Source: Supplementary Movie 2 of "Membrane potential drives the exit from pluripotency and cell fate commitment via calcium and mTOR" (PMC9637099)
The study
The authors work with early Xenopus tropicalis (frog) embryos and human embryonic stem cells, and test whether the electrical potential across the cell membrane matters for early development. One gene they deplete is kcnh6, which encodes a potassium channel and came up as a candidate gene in patients with congenital heart disease and heterotaxy.

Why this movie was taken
It is the kcnh6-depleted half of a pair; Supplementary Movie 1 is the control morpholino embryo. The embryo was injected at the one-cell stage with mRNA for the calcium indicator GCaMP6 (green, brighter when calcium rises) and for mCherry (reference for expression level, not evident in the frames seen), then with a translation-blocking kcnh6 morpholino. The view is the animal pole (prospective ectoderm) of a live stage 10 (early gastrula) embryo, held in methylcellulose between coverslips, on a confocal microscope with a 20x objective. Single panel, 1 frame per second for 20 s. No clock or scale bar is visible in the frames seen; scale not given.

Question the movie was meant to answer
What does the calcium signal do over time in animal pole cells of a kcnh6-depleted embryo, in which cells, and over how much of the field?

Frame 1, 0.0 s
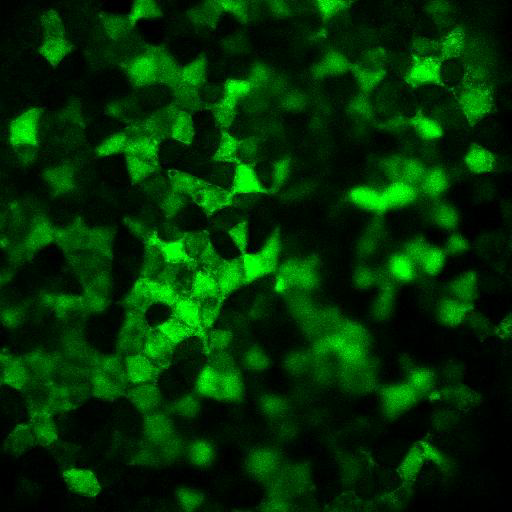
The prospective ectoderm at the animal pole is a sheet of epithelial cells over looser deep cells, and at early gastrula it is leaving pluripotency and becoming competent to choose a fate. Its cells hold a negative membrane potential largely because potassium leaks out through channels, while pumps keep cytosolic calcium low. Kcnh6 is one such potassium channel. Depleting it should leave cells depolarized, which could open voltage-gated calcium channels and admit calcium. The movie tests whether calcium then rises, and whether it does so as brief flashes in single cells, as spreading waves or as a sustained elevation.

At this first moment the tissue is strongly mosaic: many cells across the field have bright GCaMP6 filling the cytoplasm, several form a contiguous cluster, and nearly black cells sit directly against them. Neighbours therefore differ in calcium, in the amount of indicator they inherited from the injected mRNA, or both; without a visible mCherry signal, one frame cannot separate these. Softly blurred cells probably lie out of the focal plane, so their brightness is harder to compare. Only change within the same cell over the coming seconds can reveal calcium dynamics, and steady brightness would fit either sustained calcium or high expression.

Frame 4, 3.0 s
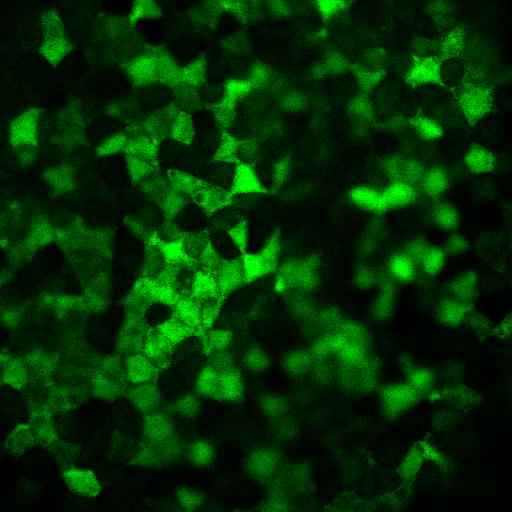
Individual ectoderm cells already move their cytosolic calcium in both directions over these three seconds. A small cell at the lower edge of the bright cluster climbs step by step, by about a quarter, and a dim star-shaped cell left of the cluster climbs by more than half, while cells touching them do not follow. Indicator cannot accumulate this fast, so calcium is the likely cause, entering through membrane channels or released from the endoplasmic reticulum; the movie cannot tell which. Other cells do the reverse: an elongated bright cell farther left and one of two touching cells below the cluster each lose about a fifth of their GCaMP6 signal, probably as calcium is pumped out or back into stores.

Each change stays within one cell, and no front crosses the cluster, so calcium is not travelling as a wave here. A little over half of the labelled cells stay within a tenth of their starting level, beside persistently dark neighbours, which fits sustained calcium or simply more indicator. Three seconds is too short to separate these, or to credit any change to loss of Kcnh6.

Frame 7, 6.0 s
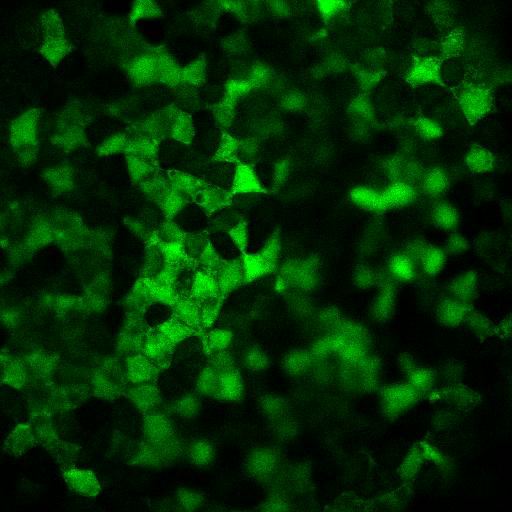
Cytosolic calcium keeps rising in some ectoderm cells while it falls in others, so the cells act on their own schedules rather than together. The dim star-shaped cell left of the main cluster goes on climbing steadily and now has more than twice its starting signal, and a small cell between the cluster's upper and lower parts gains nearly half over this interval. Meanwhile a brilliant, angular cell just below it begins to dim, and the fading member of the touching pair below the cluster drops by more than a quarter while its partner stays bright. GCaMP6 protein is not lost cell by cell this fast, so such falls probably mean calcium is being pumped out or back into the endoplasmic reticulum.

The small cell at the lower edge is still creeping upward, so its elevation has outlasted a one-second flash. No wavefront links these changes. Falls now outnumber rises about three to one, and the main cluster as a whole has lost about a tenth of its starting signal, although just over half of the labelled cells still change little within three seconds; that steadiness fits either sustained calcium or unequal indicator.

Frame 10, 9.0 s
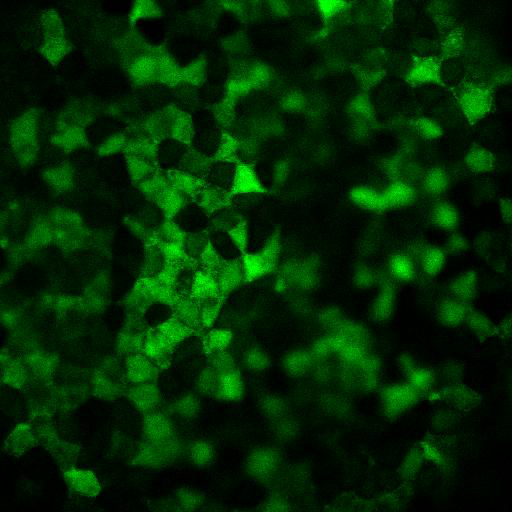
Calcium keeps rising and falling cell by cell. The clearest new rise is in a dim cell wedged between two dark ones at the top of the main cluster: its GCaMP6 signal doubles in three seconds, with the biggest step between 6 and 7 s, while both neighbours stay dark. The star-shaped cell left of the cluster also brightens, and a cell at the far edge of the field, many cell widths away, doubles as it emerges from near darkness. These cells must already have held indicator, so their earlier dimness partly reflected low calcium.

The elongated cell farther left does the reverse, losing another quarter as its calcium is probably pumped out or back into stores. The fading member of the touching pair below the cluster also drops further beside its bright partner. These opposing changes argue against a uniform focus shift or bleaching as the main cause, and no front links them. Falls are gaining on rises, however: nearly half of the labelled cells dim by more than a tenth in this interval, and the main cluster as a whole loses about another tenth. The tissue's total calcium signal is therefore sinking while single cells rise within it.

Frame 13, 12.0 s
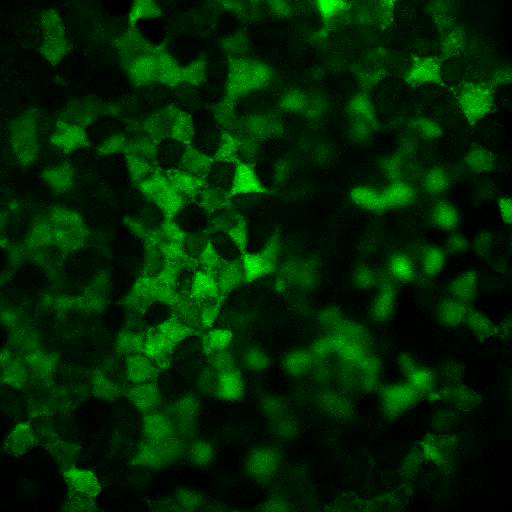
Calcium keeps changing cell by cell, and two touching cells move in opposite directions. Just above the main cluster, a dim cell beside a bright partner brightens by about two thirds, fastest between 9 and 10 s and still climbing at 12 s, while the partner loses nearly a quarter of its signal. The pair looks like one bright block at 12 s because one cell fills as the other empties. The cell at the far edge of the field doubles, whereas the cell wedged between two dark neighbours gains about 40% and the star-shaped cell is levelling off. A faster rise probably means that entry or store release exceeds pumping by more, and levelling off that the two have come into balance.

The elongated cell farther left keeps dimming, as do half of the labelled cells, and the main cluster loses about a seventh of its signal in three seconds. Clearance, or loss of whatever held calcium up, is thus spread over the tissue, while no front links the active cells. Simple bleaching should slow as indicator is used up, but this decline is getting steeper, so falling calcium is the likelier main cause; absolute levels still cannot be separated from indicator abundance.

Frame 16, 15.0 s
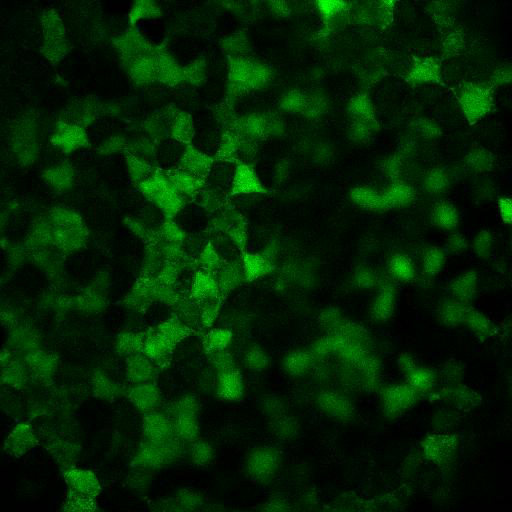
Calcium continues to rise in scattered cells, now against a clear tissue-wide decline. Near the edge of the field farthest from the main cluster, two calcium changes overlap: an elongated cell that has been bright since the start fades, while a polygonal cell against it fills as a whole, having begun several seconds earlier. The picture of a compact patch widening into a polygon comes from this handover between neighbours, so it gives no evidence that calcium entered at one side and spread through the cytoplasm. A dim cell well below the cluster doubles in these three seconds, another directly below a bright cell at the opposite edge gains about two thirds, and the cell wedged between two dark neighbours is still climbing.

At the cluster's right border, a narrow cell and the upward extension of the bright angular cell lose signal, and the elongated cell far to the left keeps fading, consistent with continued calcium clearance. More than half of the labelled cells dim by over a tenth in this interval and only about one in twenty brightens as much. Rises stay isolated, and the decline advances as no front.

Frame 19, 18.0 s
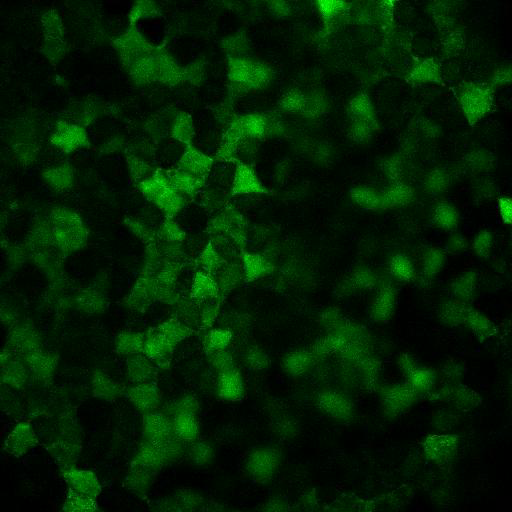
Ectoderm cells keep moving calcium independently, but one rise now involves touching cells. At the top of the main cluster, a slanting cell between dark neighbours and the blurred cell at its upper end both climb from 15 to 18 s until they look almost continuous. The blurred cell started first, at about 9 s, and the slanting cell gained most of its signal only after 13 s, an order that would fit calcium or a messenger passing through a junction; coincident rises or overlapping parts of one cell would look the same, and the dark neighbours do not follow. The cell well below the cluster adds about another quarter, its rise slowing toward 18 s.

Clearance dominates elsewhere. The narrow tapering cell at the cluster's lower tip loses a quarter of its signal, the extension of the bright angular cell fades, and the elongated cell far to the left has nearly merged with the background. Some 60% of labelled cells dim by over a tenth in these three seconds, about a third hold their level and one in twenty rises, and the main cluster is below half of its starting signal. Mosaic signal therefore persists on a falling level, with local rises lasting many seconds and no travelling wave.

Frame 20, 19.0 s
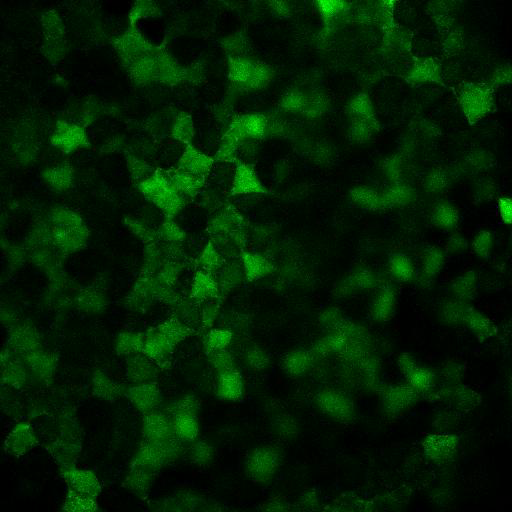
Over this last second the ectoderm mostly goes on losing calcium signal, with a few cells still rising. A thin cell between dark neighbours near the edge of the field above the main cluster, which had only just begun to brighten, gains more than a third, and the blurred cell at the cluster's top and its slanting partner edge upward again. The bright angular cells keep dimming and their dark neighbours stay dark. The joint signal of the slanting pair still cannot show whether calcium passed between them.

Over the whole movie, the cells that began bright lost a little over half of their signal on average, about one in seven kept at least 80% of it, and a scattered minority at least doubled. The tissue therefore does not hold a fixed high level; calcium entry or release probably fell behind pumping in most cells. In the control embryo, cells also rise and fall over seconds, but far fewer are bright and the total stays nearly level. That pattern would fit extra calcium in depolarized, Kcnh6-depleted cells. Voltage is not measured, though, and Cav1.2 transcripts at this stage were found in the inner ectodermal layer, not the outer (X. laevis, PMC6831629), so the channel involved, and mCherry normalization, remain open.

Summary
The prospective ectoderm sets cytosolic calcium by balancing entry and store release against pumping. Losing Kcnh6, a potassium channel, should depolarize its cells and could favour entry through voltage-gated channels, though neither voltage nor channel activity is measured here. At 0 s, GCaMP6 was bright in many scattered cells and a contiguous cluster, beside nearly dark neighbours. Two things then happened together. Single cells changed on their own schedules: a star-shaped cell left of the cluster climbed steadily from 0 s and levelled off after about 15 s; a far-edge cell, dark until 6 s, was bright by 12 s; an elongated cell farther left and one member of a touching pair below the cluster faded largely away; and at the cluster's top a blurred cell rose from about 9 s and its slanting neighbour mainly after 13 s. Meanwhile the tissue as a whole lost signal, by about 36% over 19 s and ever faster, with falls outnumbering rises from the start. No wave crossed the tissue.

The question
The movie answers the descriptive question clearly in part. GCaMP6 signal is widespread but mosaic, and it declines: the area above a moderately bright level shrinks from about 44% to under 29% of the field. Cells that began bright kept a median of 44% of their signal, about 15% kept at least 80%, and a scattered minority at least doubled. There is no synchronized flash or travelling wave. In the control movie, only about 6% of the field exceeds the same level at the start, its total falls by just 6%, and single cells nevertheless rise and fall at similar speeds. In this pair, Kcnh6 loss therefore goes with more bright cells and a shared decline, while slow single-cell excursions occur with or without it. The movies do not establish absolute calcium, equal indicator and equal exposure in the two embryos, or cause; those need mCherry normalization, matched settings and replicates.

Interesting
First, the set of bright cells turns over while the tissue stays mosaic, and the control does this too. Cells may take turns in calcium excursions lasting over ten seconds as normal early-gastrula behaviour, which loss of Kcnh6 might make more common. I am confident of the turnover, less so of its cause; longer ratiometric recordings in three dimensions, with Kcnh6 rescue, would test it.

Second, bright cells often touch cells that stay dark, so calcium seems poorly shared. Yet in Xenopus, wounding early gastrula epithelium sends a calcium wave into neighbouring cells (PMC10918254), so the tissue can relay a signal. Perhaps these excursions stay below the trigger for relay, or the dark cells lack indicator. Ionomycin would show whether they can respond; dye coupling and junction blockers would test exchange, especially in the late-rising pair.

Third, the shared decline needs an explanation. Bleaching would normally slow with time, but this loss speeds up from about 1.5% to 3% per second, and some cells brighten severalfold under the same light. A sharp cell border in the cluster stays in place and in focus, so drift is unlikely to explain it, though other depths were not followed. Calcium could be settling after mounting, or voltage-gated entry could be inactivating; both are guesses. Varying laser dose and settling time, and blocking L-type channels, would tell them apart.

